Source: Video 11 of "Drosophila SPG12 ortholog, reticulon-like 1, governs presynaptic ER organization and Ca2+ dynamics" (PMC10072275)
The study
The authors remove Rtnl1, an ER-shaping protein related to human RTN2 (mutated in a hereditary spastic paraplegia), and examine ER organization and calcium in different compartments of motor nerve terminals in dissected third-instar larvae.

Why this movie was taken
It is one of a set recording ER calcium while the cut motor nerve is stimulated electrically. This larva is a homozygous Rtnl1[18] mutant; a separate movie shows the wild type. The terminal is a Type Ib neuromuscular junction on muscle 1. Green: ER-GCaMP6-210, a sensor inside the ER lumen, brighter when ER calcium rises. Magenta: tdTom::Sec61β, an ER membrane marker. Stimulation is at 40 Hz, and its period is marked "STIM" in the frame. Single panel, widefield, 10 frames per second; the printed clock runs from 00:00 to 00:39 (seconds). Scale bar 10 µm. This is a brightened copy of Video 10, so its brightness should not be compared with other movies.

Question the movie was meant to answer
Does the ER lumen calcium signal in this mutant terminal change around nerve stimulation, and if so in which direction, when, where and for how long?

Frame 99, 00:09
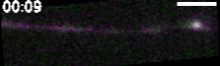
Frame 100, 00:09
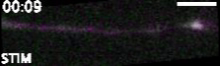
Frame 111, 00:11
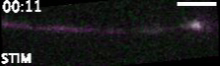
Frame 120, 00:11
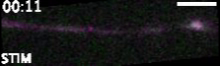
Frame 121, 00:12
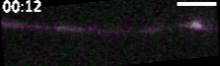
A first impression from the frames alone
Lumenal ER-GCaMP signal falls during the 40 Hz train while the ER membrane marker hardly changes. Seen in the frames and notes: ER-GCaMP drops to about 12% below its pre-stimulus level during the train, Sec61β only about 3%, and the swelling looks more membrane-marker-dominated late in the train than before or after. Established: fly terminals usually fill their ER during firing, and about 10% of nerves show small sharp falls (PMC7438849). Inference: without Rtnl1, release through ryanodine or IP3 receptors, or weak SERCA uptake, may make net flux outward. A transient acid shift of the sensor is the main rival. The change is small and comes from one dim terminal.

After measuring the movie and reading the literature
Stimulated mutant nerve ending briefly loses ER calcium signal
In a fly motor nerve ending lacking the ER-shaping protein Rtnl1, the calcium signal inside the ER drops by about a tenth during a two-second burst of firing and then recovers, a real effect that the source paper already reports and plots.

What cannot be tested here comes first: no calcium-insensitive lumenal reporter, lumenal pH sensor or drug was found in the movies or the parts of the paper read, so the cause is inferred.

What is seen, in one terminal and one train, is clear. When this Rtnl1 mutant ending is driven at 40 Hz, its ER-lumen sensor dims from about half a second into the train, reaches 10-15% below the earlier level around the end, half recovers in about two seconds, and later drifts to about 9% above the start. The ER membrane marker over the whole terminal changes by 2% or less. Of 17 non-overlapping windows away from the train, none falls as far, either for green or for the green/red ratio. All ten segments have negative estimates, though one is not distinguishable from zero. The first reader's observation stands.

The comparisons are few. The one wild-type Ib movie shows no fall and rises by about 28%. The one other mutant recording, an Is terminal, falls 26%; its marker falls 8%, so part may be focus, but the ratio still falls 19%. The wild-type Is terminal as a whole shows no significant dip. Video 10 is the same recording as this one.

The best reading is a brief net loss of calcium from the ER, visible because uptake is weak in this terminal. Whether release is increased or only unmasked cannot be told, and the proposed channels and pump are untested. Acidification is the main rival. Fly terminals acidify by about 0.1 unit during 80 Hz trains, with a recovery time constant of 11 s. A single-exponential recovery here is slow, 15-27 s, while a somewhat better two-part fit has a fast component under one second. Recovery therefore does not settle the matter, and I have raised the probability of this rival.

None of it is new. The paper says that Rtnl1 loss often made the initial rapid release appear in Ib terminals and cites this movie. Figure 7D plots single mutant traces that dip, found in over half of the terminals tested, beside others that only rise; Figure 7E gives the statistics. The Discussion says mutant Ib boutons act like Is boutons. The averaged traces in Figures 7C and 9 hide the dip. The plotted dips are shallower than mine, to about 6%, a difference I cannot resolve from a brightened movie. The same laboratory earlier saw small sharp falls in about a tenth of nerves. The finding is real, already published, and of low interest.

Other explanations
1. Acid shift of the sensor (about 17%, raised after the recovery fit). FOR: 80 Hz, 2 s trains acidify fly terminals by about 0.1 unit, HPTS fall about 11%, acidification time constant 1.25 s, recovery 11 s (PMC4282566). Size and onset match, and single-exponential recoveries here (15-27 s) do not exclude it. AGAINST: the better two-part fit has a fast part of 0.8-0.9 s, and half the dip is gone in about 2 s; the mutant's smaller cytosolic calcium response should load less acid (inference). That paper measured cytosol, not lumen. A rise in WT Ib could hide an equal acid effect.
2. Movement, defocus or contraction (about 4%). AGAINST in V11: centroid stable, red steady. FOR in V8: red falls 8.4%, lower than all 17 non-overlapping null windows, so part of that dip may be focus; the ratio still falls 19%.
3. Bleaching or display scaling (about 2%). AGAINST: step at the train and recovery above baseline. V10's red fall of 13% in the same recording shows that clipping can alter percentages, so absolute size is approximate.
4. Noise (below 1%): 0 of 17 windows.
5. Lumen-only redistribution out of the terminal (about 1-2%): not excluded; the membrane marker does not fall.

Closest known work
PMC10072275 (source, opened): nearest; same phenomenon, genotype, terminal and this movie, with population statistics. My dip (-10 to -15%) is deeper than the plotted ones (to about -0.06); background subtraction and display scaling may explain this, untested. Nothing is left as new.
PMC7438849 (passages read): same lab and sensor; small sharp lumenal decreases in about 10% of nerves, more often in axons than at the NMJ. Differs: not linked there to Rtnl1 loss, and its abstract reports larger evoked ER responses in reticulon/REEP mutants.
PMC4282566 (passages read): evoked acidification in fly terminals; cytosolic, 80 Hz, basis of the pH rival.
PMC7837115 (search abstract only): more axonal ER after autophagy loss raises transmission; related by theme only.

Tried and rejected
A global mask failed on Video 10 (nearly black outside one bouton); local strips gave -21% green, -13% red, and segment values there were meaningless, including +140% in one. The step-and-ramp onset fit gave an implausible frame 96 for V7 and was dropped there. V7's whole-terminal dip was not beyond its null. V8's exponential-plus-slope fit to the ratio did not converge sensibly. My first argument that recovery is clearly faster than pH was weakened by the fits in a check. One V9 segment (x 4-46) read -7% at frames 103-106, a 4-frame mean with frame SD 10.6%, before rising 22%. Movement, defocus, background change, bleaching and repeated frames were tested and rejected for V11. Positive control: V9 rise with red flat.

